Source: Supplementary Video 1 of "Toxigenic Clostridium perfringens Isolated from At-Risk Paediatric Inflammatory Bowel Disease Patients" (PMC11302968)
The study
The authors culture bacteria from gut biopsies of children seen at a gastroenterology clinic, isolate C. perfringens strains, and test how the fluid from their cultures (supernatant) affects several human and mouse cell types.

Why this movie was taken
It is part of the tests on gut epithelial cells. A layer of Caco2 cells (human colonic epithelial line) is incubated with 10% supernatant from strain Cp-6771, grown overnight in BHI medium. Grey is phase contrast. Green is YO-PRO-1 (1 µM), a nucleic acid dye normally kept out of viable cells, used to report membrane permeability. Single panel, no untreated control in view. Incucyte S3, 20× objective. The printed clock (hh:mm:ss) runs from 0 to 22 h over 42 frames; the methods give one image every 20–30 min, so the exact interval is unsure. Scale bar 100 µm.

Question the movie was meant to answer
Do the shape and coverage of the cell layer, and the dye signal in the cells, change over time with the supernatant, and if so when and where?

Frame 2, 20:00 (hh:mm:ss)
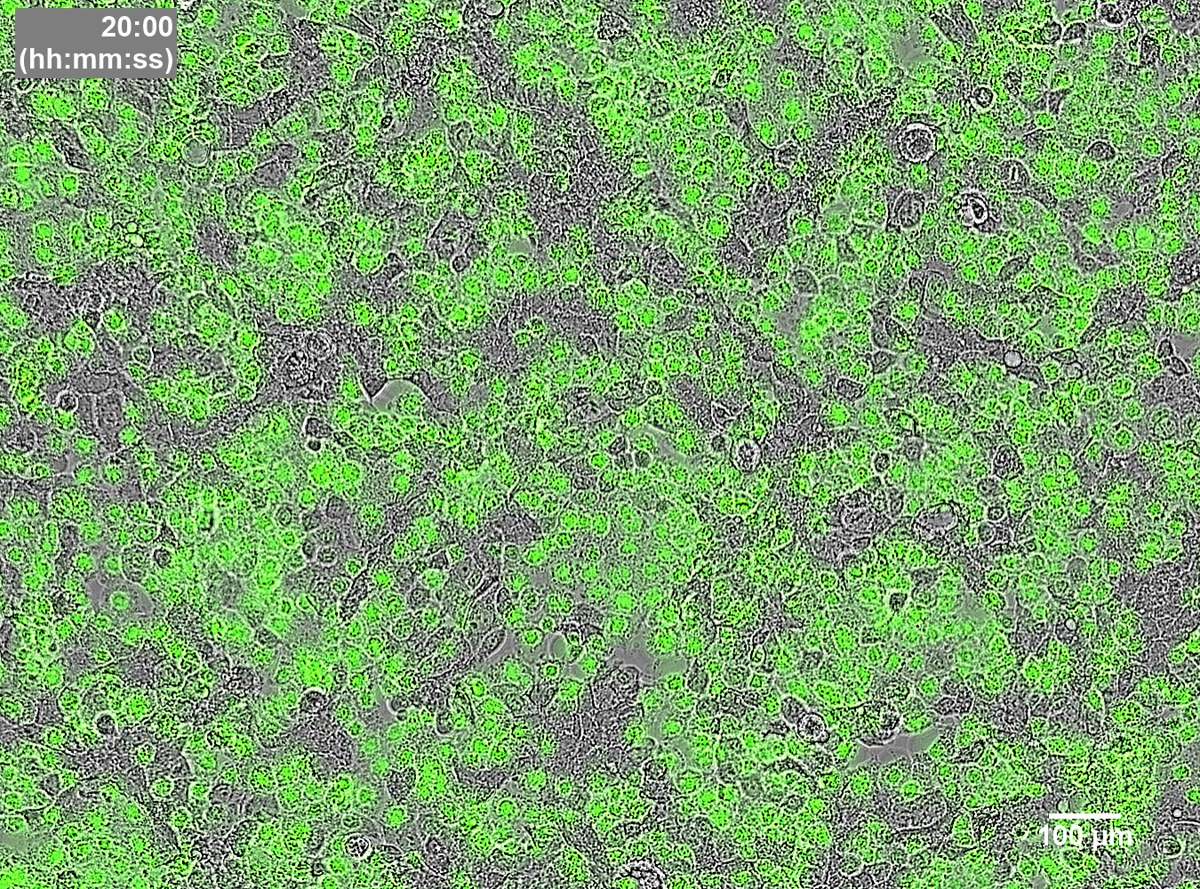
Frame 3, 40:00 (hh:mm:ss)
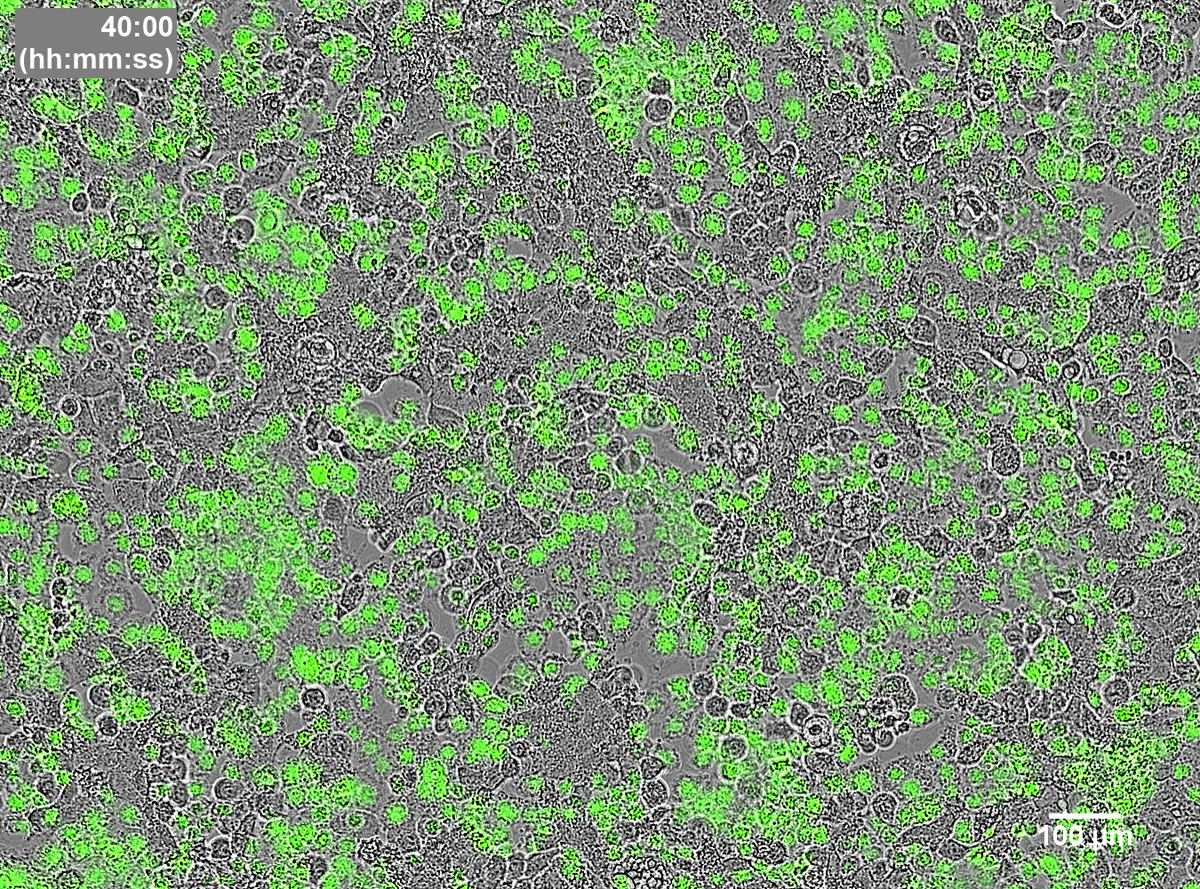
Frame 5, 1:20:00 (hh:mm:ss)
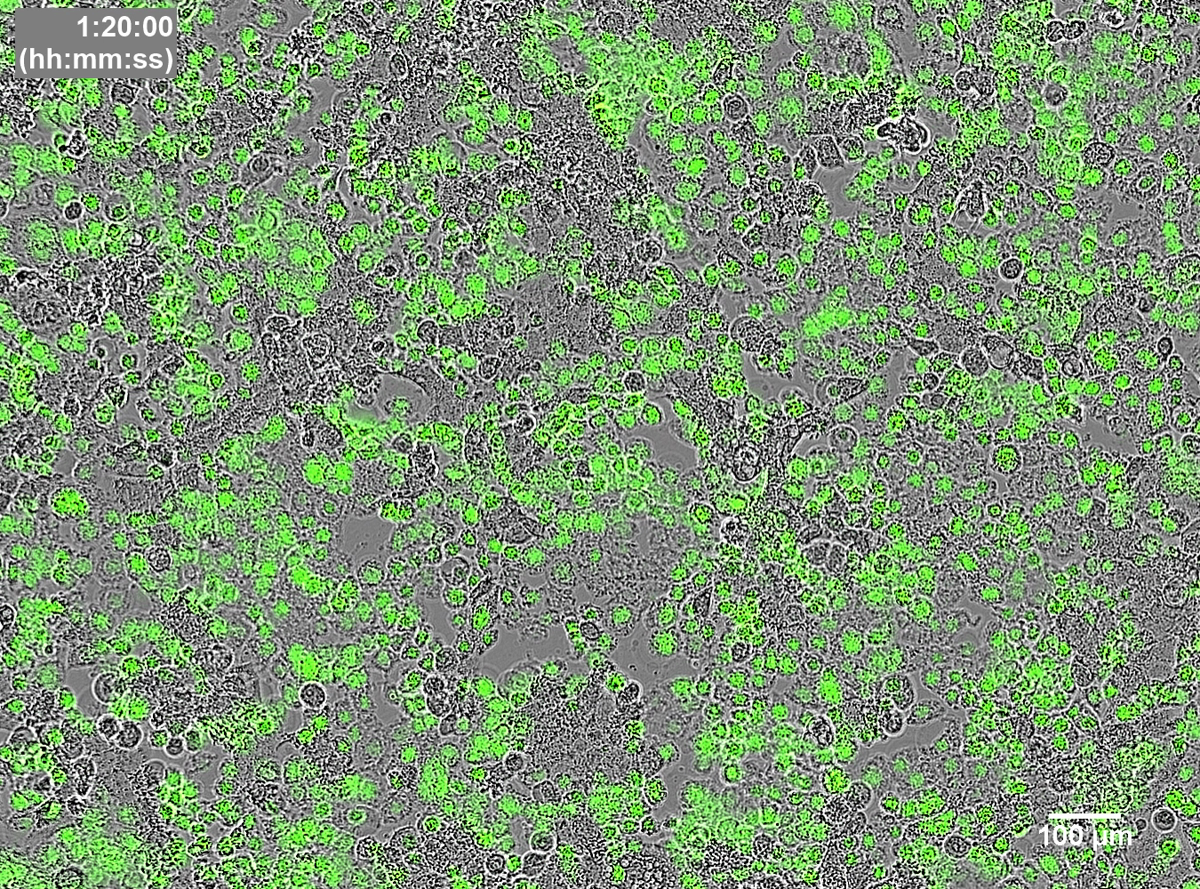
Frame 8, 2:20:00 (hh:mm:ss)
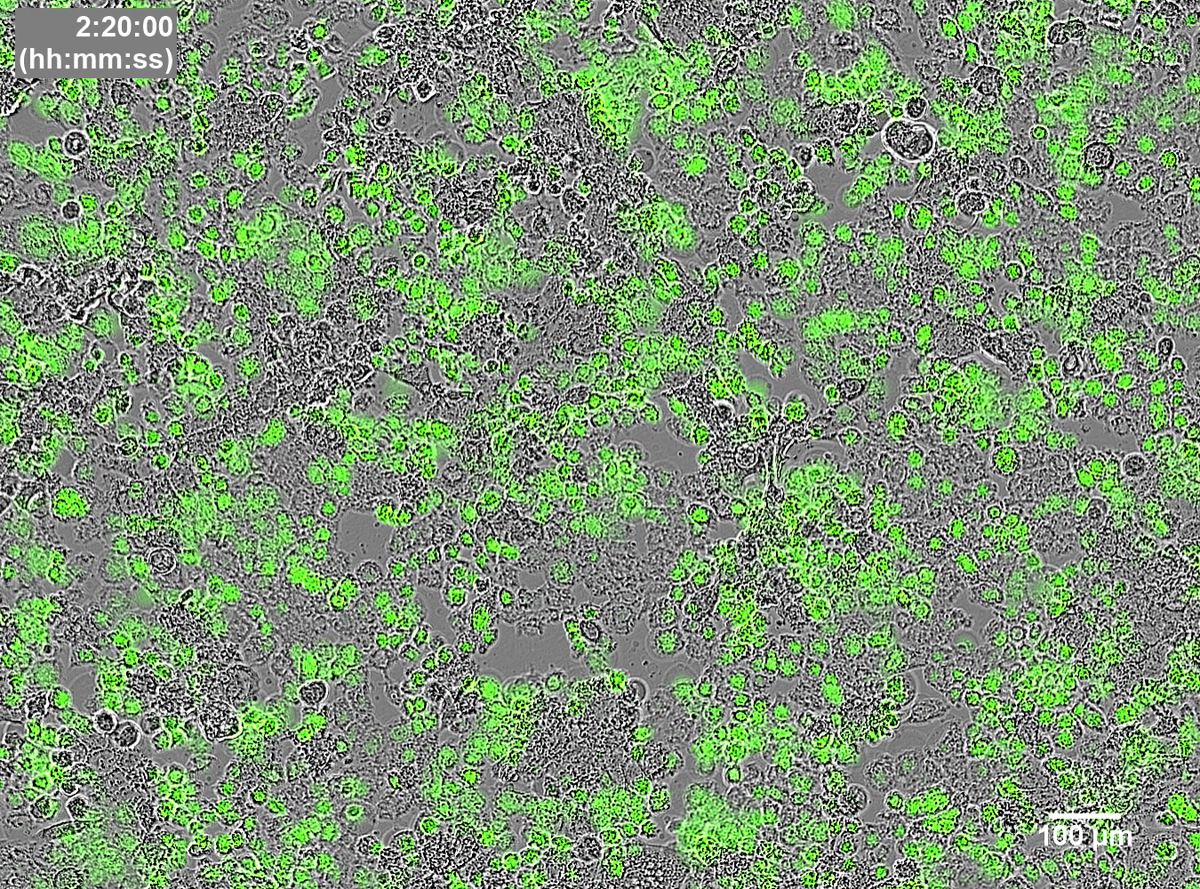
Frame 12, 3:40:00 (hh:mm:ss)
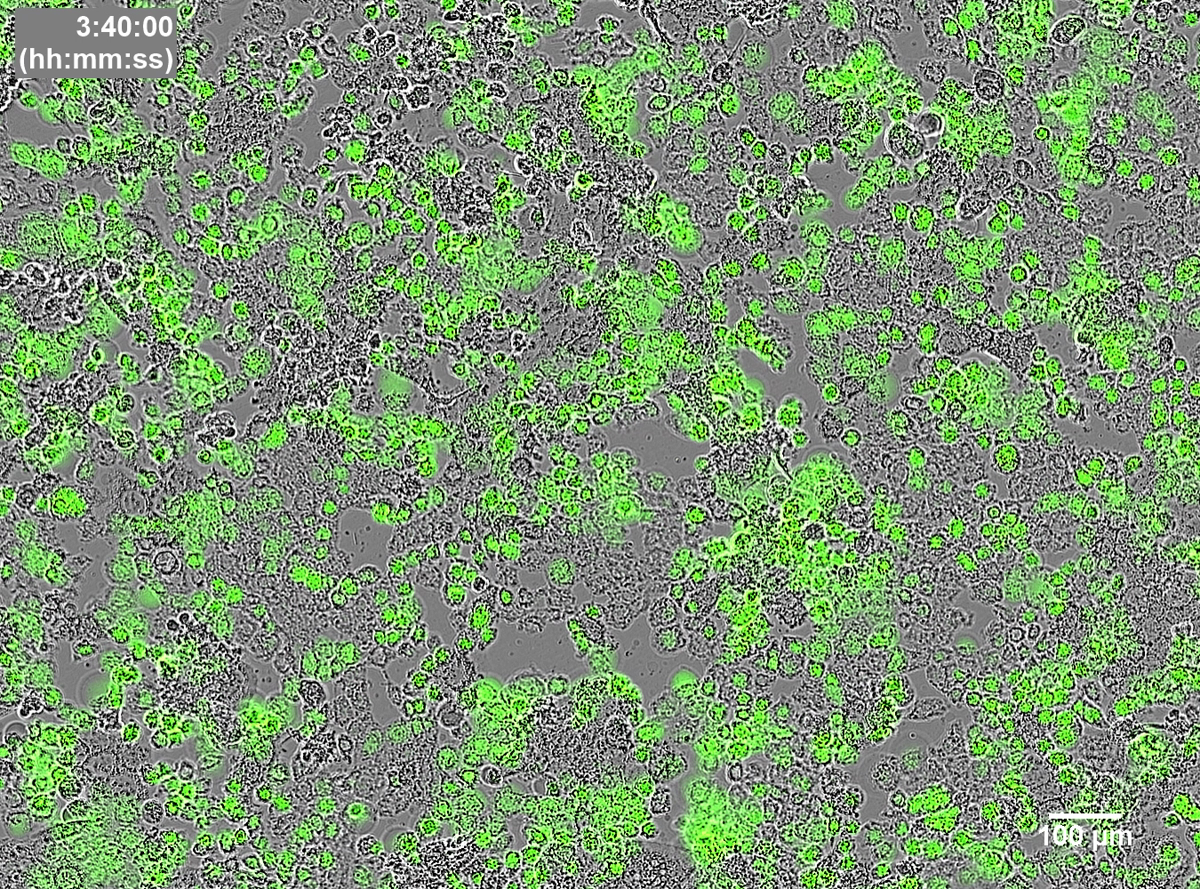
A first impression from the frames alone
A coherent dye-poor island shrinks while labelled nuclei crowd around its rim. Seen: at 20 min this patch is a dark granular area among labelled neighbours. It stays mostly dye-free, becomes smaller between roughly 40 min and 6 h, and is bordered by crowded labelled nuclei. In late frames angular, elongated dark cells are visible in or next to it. The notes treat survivors mainly as single cells. Inference: it may be a resistant group that stayed mechanically joined, contracted and gathered dead neighbours, making it a force source for local clumping and perhaps the origin of the late stretched dark cell nearby. Alternatively it is material that lost its nucleic acid very early.

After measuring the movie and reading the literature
Unstained cell patch shrinks as dye spreads around
One patch of gut cells that keeps a dye out loses about two thirds of its visible area in four to five hours, while the green signal around it broadens; the stained nuclei we could follow showed no net movement toward it.

What could not be tested comes first: there is no nuclear, viability or junction marker, so whether this patch is alive, joined or contractile is unknown.

The patch is real. In the lower centre of the field a group of Caco2 cells is dye-poor with visible borders at the start and at 20 minutes; by 40 minutes it is a granular sheet among labelled nuclei. Its dye-poor area first rises from 9.2k to 17.5k pixels, as neighbouring green condenses onto nuclei, then falls to 6.2k by 5 h and stays low. The shrinkage is confirmed, at about 64%.

Crowding of nuclei is not. Labelled nuclei in rings around it are as many at 6 h as at 1 h, a fixed rim goes from 29 to 20, and the distance between neighbouring nuclei is 24.6 then 24.9 pixels, while it widens elsewhere. What rises is green per area: the ring doubles, and each rim nucleus gains a broad green skirt, at the 97th percentile of the field. Whether this is swelling, piling or defocus is untested.

A contracting island should bring its surroundings in. Of 22 rim nuclei followed from 1 to 6 h, 13 moved inward, with a mean of -0.5 pixels, within the spread elsewhere; other settings agree. Texture further out moves away. The trackers lose half the nuclei and most of the granular interior, and a few lower nuclei did move in by up to 8 pixels.

Some results favour the first reader. The patch shrinks more than most: 19 of 24 dye-poor patches lose area, and this one ranks fifth (0.44 kept, median 0.71). Bare area just outside doubles, so cells do retract nearby. Loss confined to the edge fits either reading. Local piling out of plane therefore remains possible.

Late smooth areas inside the patch may be spread survivors or bare substrate. The stretched cell at lower right seems to arise from dark cells outside the rim, by eye only.

The paper already says that cells contract at 10% supernatant and that many shrivelled cells exclude dye, and plots whole-field curves; it describes no patches. Organoid cells show none, but are another cell type. Among papers opened, the source is nearest; what is left is one local description. I rate the force-source reading at about 12%.

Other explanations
(1) Joined live group that contracts and gathers or piles dead neighbours (about 20%). For: strong shrinkage, growing bare gap outside, bright out-of-focus rim, denser texture, a few inward nuclei. Against: no net inward motion or closer nuclear spacing. Not excluded: piling out of plane, and fast movers lost by tracking (535 of 1,153 kept at the widest gate); the granular interior was poorly tracked (n=8).
(2) Remnant that lost its nucleic acid early (about 15%). For: granular, no clear nuclei in phase after 40 min, centre never labelled. Against: dye-poor cells with visible borders at 0 and 20 min, smooth flat areas inside later, which may be spread cells or bare substrate. Undecided.
(3) Focus or display effect alone (about 5%). For: green haze over empty gap. Against: field green is nearly flat while the ring doubles.
(4) Patch as origin of the late stretched cell: not shown. A dark cell and thin processes outside the lower-right rim are seen from frames 14-22; by eye, not tracked.

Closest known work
Nearest: PMC11302968 (source, opened): same dye-excluding, contracting Caco2 cells; what is left as new is only a local description of one patch and its rim. PMC4472510 (opened, passages): listeriolysin O on Caco2, resistance drop with tight junction and actin rearrangement; no islands in the passages read. PMC4726729 (opened, passages): C. perfringens delta-toxin kills Caco2; swelling and blebbing, shown in A549; no islands. PMC7168673 (opened, passages): epithelial cells differ in suilysin binding and can reseal pores, so dye-negative cells may have resealed; flow cytometry, no spatial data. PMC8825411 (opened, passages): pyolysin causes cytoskeletal contraction in cultured epithelial cells; no gathering of dead neighbours. Six searches found no paper on dye-excluding islands gathering dead neighbours.

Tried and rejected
My first statement that all 24 dark patches shrink came from a fixed mask, which can only lose area; with a 30 px margin it is 19 of 24. Rims of 27 labelled patches brighten too (median 1.48x; this patch 1.60x, dark patches 1.29x), but such rims start low, so part may be regression to the mean; I no longer lean on it. Integer-pixel flow gave -2.1 px near the centre (10th percentile) and -1.8 px at 30-60 px (32nd); sub-pixel tracking did not reproduce it. Strict nuclear tracking (n=13, -0.15 px) was repeated with wider gates. Early green does not predict later green: frame 1 against 5 r=0.11, against 19 r=0.0. Drift excluded. A check returned nothing and was redone.

